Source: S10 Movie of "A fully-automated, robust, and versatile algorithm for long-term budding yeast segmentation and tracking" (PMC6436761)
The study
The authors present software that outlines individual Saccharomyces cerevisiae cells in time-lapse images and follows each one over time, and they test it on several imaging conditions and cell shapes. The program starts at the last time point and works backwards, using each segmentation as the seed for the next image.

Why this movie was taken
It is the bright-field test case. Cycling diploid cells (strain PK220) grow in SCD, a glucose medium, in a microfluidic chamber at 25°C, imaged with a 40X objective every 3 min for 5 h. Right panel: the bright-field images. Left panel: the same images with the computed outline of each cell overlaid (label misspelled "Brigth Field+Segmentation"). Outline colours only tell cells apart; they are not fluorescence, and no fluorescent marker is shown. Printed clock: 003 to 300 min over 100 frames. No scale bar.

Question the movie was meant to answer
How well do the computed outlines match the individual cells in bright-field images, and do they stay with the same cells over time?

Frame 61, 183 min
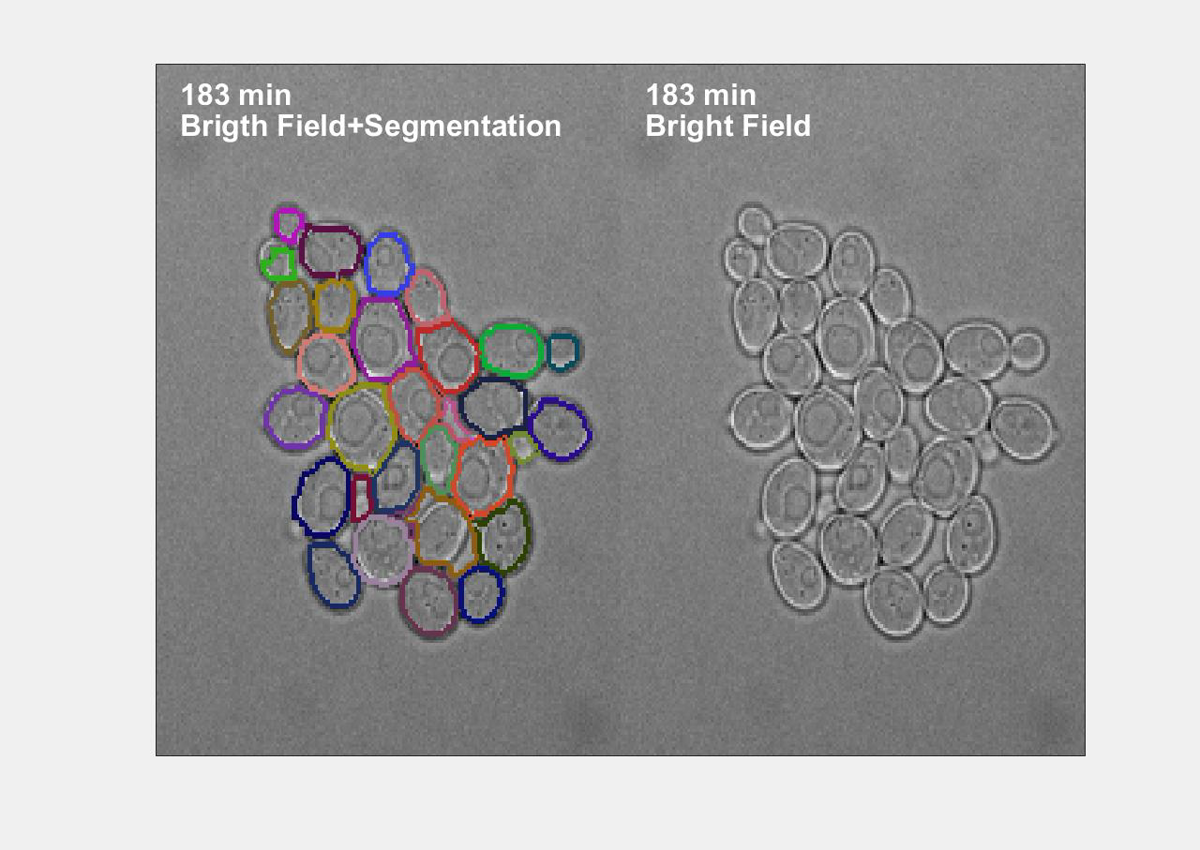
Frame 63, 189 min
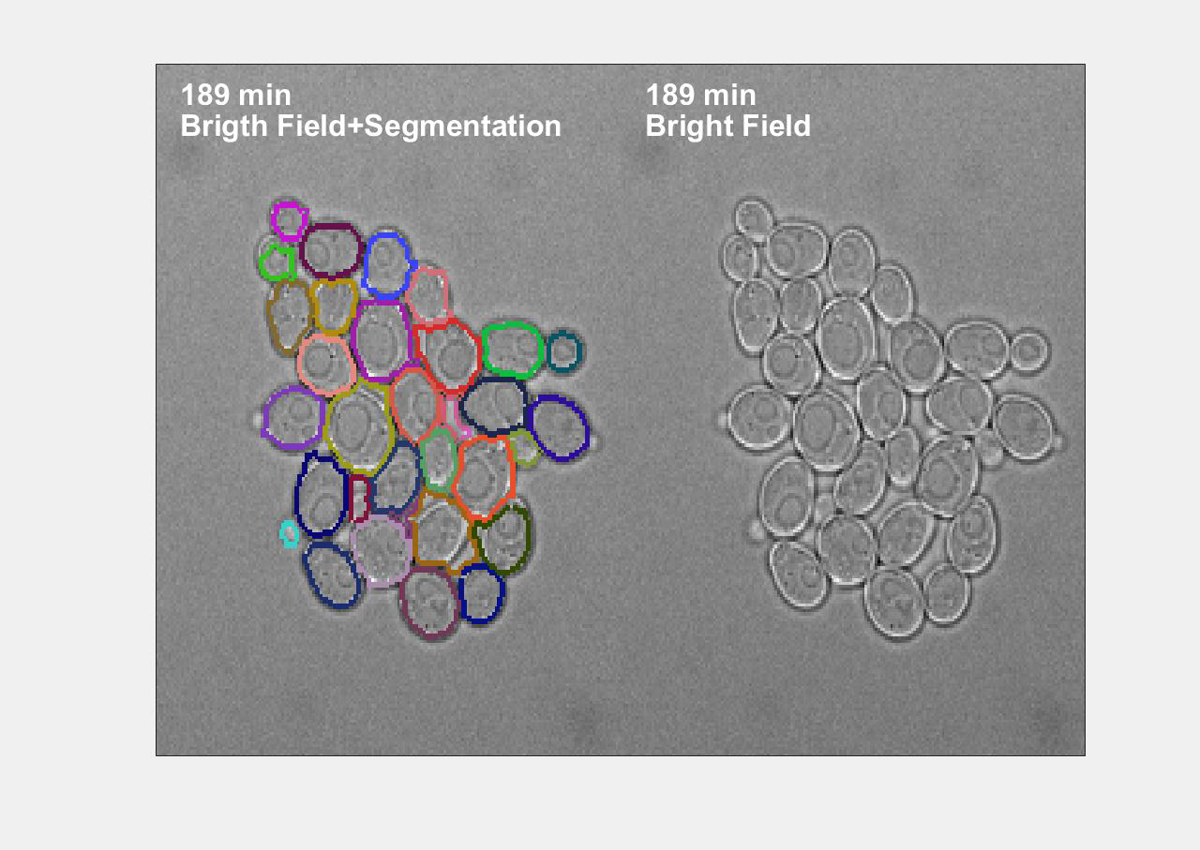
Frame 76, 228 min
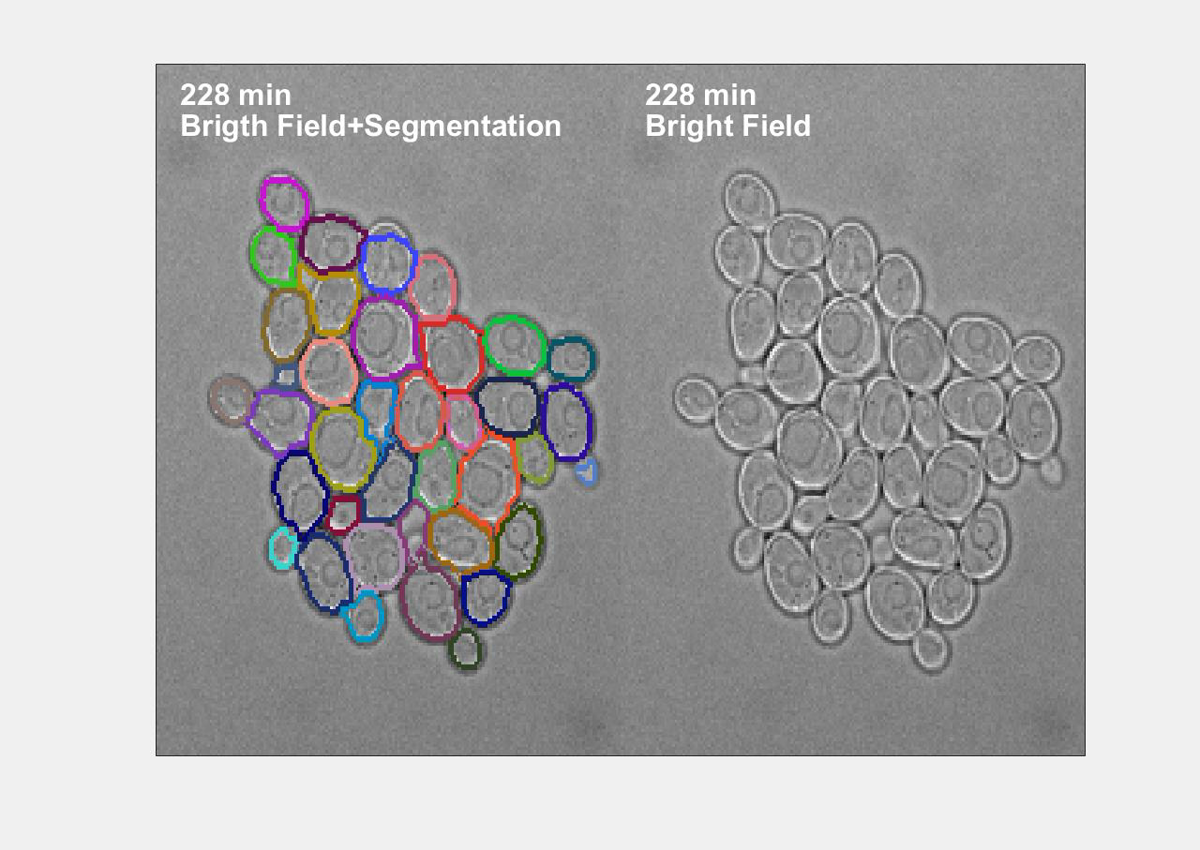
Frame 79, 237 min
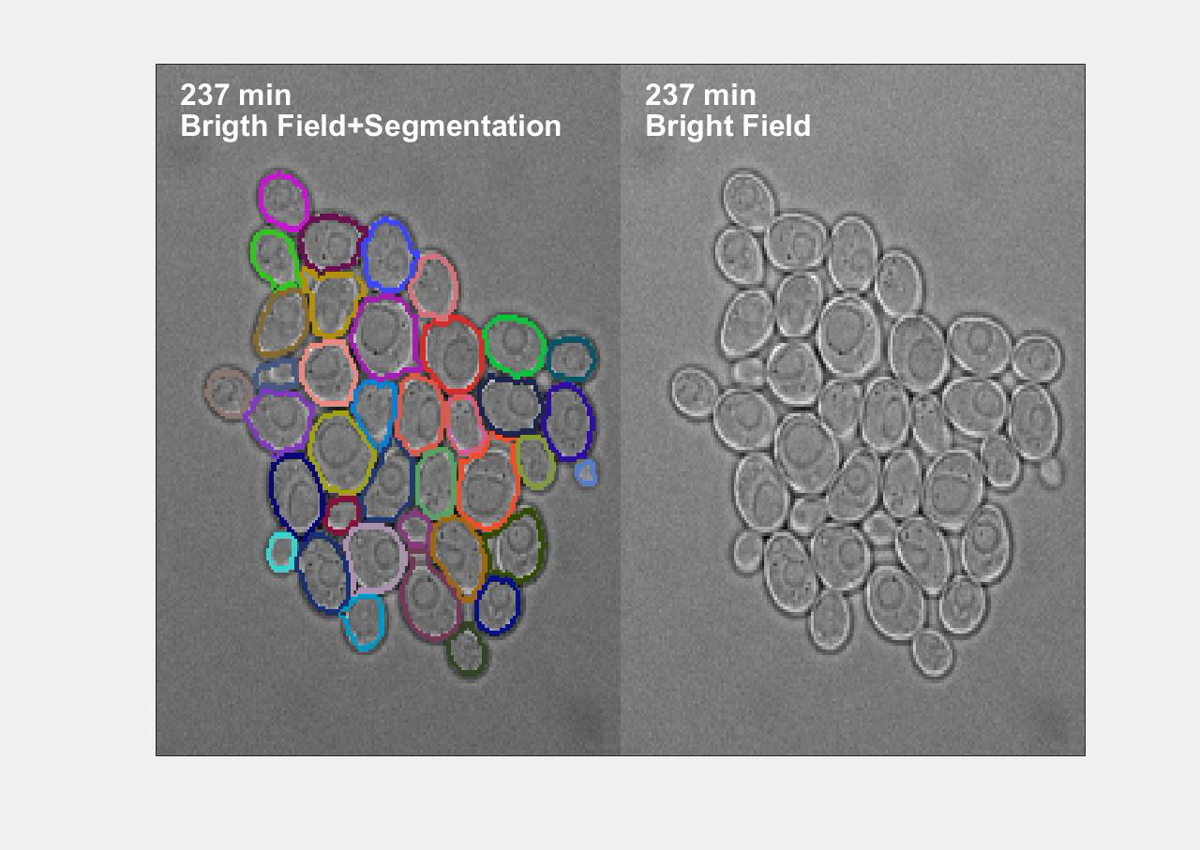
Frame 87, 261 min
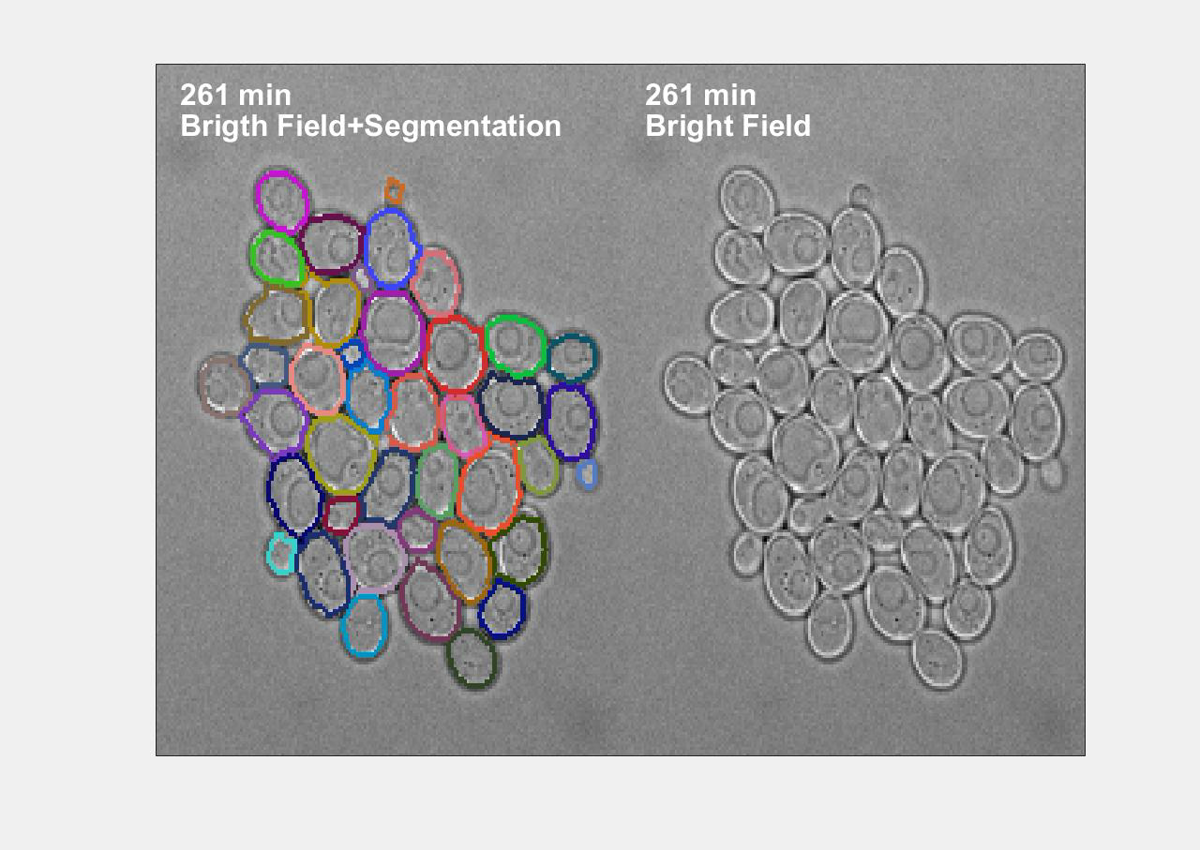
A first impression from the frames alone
New buds stop appearing on the right flank for almost two hours while the left, top, bottom and interior keep budding. Seen: the last new body on this flank is the right-hand daughter's tip bud (about 180-183 min). Every later outlined body is on the left, top, bottom or interior. The upper-right mother budded at about 24-27 and 135 min, but shows no third bud by 300 min. Her daughter, which budded at about 138-141 min, shows no second. The lower-right cell budded at about 84-87 min and shows no later bud, nor does its daughter. On the left, the left daughter budded at about 186 and again at 276-279 min, and the lower-left cell rebudded after about 96 min. Established: G1 and bud emergence respond to nutrients and stress. Inference: a local difference in medium, compression or light, or an arrest inherited within the upper-right and right-hand families, could explain this. Buds out of focus or hidden are the main alternative. The notes did not compare flanks.

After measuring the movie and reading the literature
Stalled buds sit on both sides of colony
The right edge of one yeast colony shows no clearly attributable new bud in its last two hours, but that is no quieter than chance allows once any side could have been picked, and of ten young buds followed, the two that clearly stopped growing lie on opposite sides.

The test that matters most goes against the claim. Nine right-side cells produced none or one of 14 later births that I could assign by eye among 29 cells. Taken alone this looks unusual (p 0.017-0.075), but once any side could have been chosen, a side as quiet turns up in 27-74% of shuffles. Replicate colonies, a recorded flow direction and z-stacks would be needed to rescue a local effect, and none is available.

The sighting itself partly stands. After the tip bud of the right-hand daughter appears at about 183 min, the outer right edge shows no new bud to 300 min. The boundary is soft: one bud arises at 189-198 min in a gap touching the two right-hand mothers, and another on a neighbour at the bottom right.

Growth gives a second view. Of ten young buds traced on the raw images, two clearly stop: the right tip bud (250 to 249 px2) and a lower-left bud (671 to 713 px2). A third is uncertain. The other seven gain 26-218%, including two on the right. So stalling is not confined to the right. Mature cells grow a little on both sides, 7.3% against 5.8%, but this says little, because a mother making a bud also stays the same size. Three unbudded right-hand cells are flat, which keeps a weaker local effect possible.

The colony as a whole expands more slowly at the end. Its outline doubles in 90, 121, 117, 161 and 249 min over successive hours; an earlier value of 360 min was inflated because my window cut off the top. Only the last hour is clearly slower than the late part of S1, at about 135-180 min. In S1 and S2 edge buds are seen to grow and no frozen bud was seen; 11 of 17 S1 tracks confirm growth and six are unresolved.

Figs 9 and 10 and the passages read in the text and S1 Text do not discuss any of this, though Fig 10 shows steady rather than exponential births. The nearest opened paper, PMC7718758, shows that yeast in time-lapse can slow progressively under light, but not this pattern.

I judge a flank chosen after the fact, within a colony that has scattered stalled cells, about 60% likely; chance alone 25%; a local gradient or inherited arrest about 15% together. What makes individual cells stall is untested. Interest is low.

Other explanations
1. Chance alone with normal intervals of about 110 min: about 0.25. For: a check. Against: it does not explain the two stalled buds.
2. A real local gradient on the right (medium, pressure, light): about 0.10. For: 0-1 births on nine cells, three flat unbudded right-hand cells, and the stalled tip bud. Against: one stalled bud on the left; cells 35 and 28 on the right grew 62% and 96%. Needs flow direction and replicate colonies; cannot be run here.
3. Arrest inherited in the upper-right and right-hand families: about 0.05. Against: the lower-left pair and the lower-right family are outside them. Needs a full lineage; not possible from this video.
4. Hidden buds: possible for one or two. No growing blob on the right. Needs a z-stack; cannot be run. The tip bud is slightly defocused, so constant outline does not prove constant volume.
5. Phototoxicity as common cause: untested. The Methods passages give fluorescence exposures for phase contrast but only a 20 ms exposure for 40X bright field; PMC7718758 found bright-field dose negligible in its set-up.
6. Compression as common cause: untested; edge cells face open space.

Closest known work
Nearest opened: PMC7718758 (passages). Same: growth in yeast time-lapse can decline progressively, with onset delayed by hours, from cumulative light. Differs: fluorescence excitation, population averages, no flanks or stalled buds. PMC11809470 (passages): pressure in full chambers inhibits yeast growth; here the colony has free edges. Abstract only: PMC3561091, starvation slows cycling, with G1 arrest and, for nitrogen, a G2/M delay; PMC10130656, prolonged arrest attenuates growth. What is left as new: two buds in one colony that stop at small size beside growing neighbours; too few to count as a finding.

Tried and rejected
My first headline, a doubling time of 360 min, was inflated by a clipped window and is withdrawn. I also withdraw flat mature cells as evidence of stalling, since budding mothers are flat too. Coloured-outline tracks in the main movie were fragmented and not used for growth; raw-image contours were checked by overlay. One script returned nothing. The first S1 silhouette failed and was replaced; the replacement failed on S2. Duplicate frames and right-only loss of contrast were excluded.

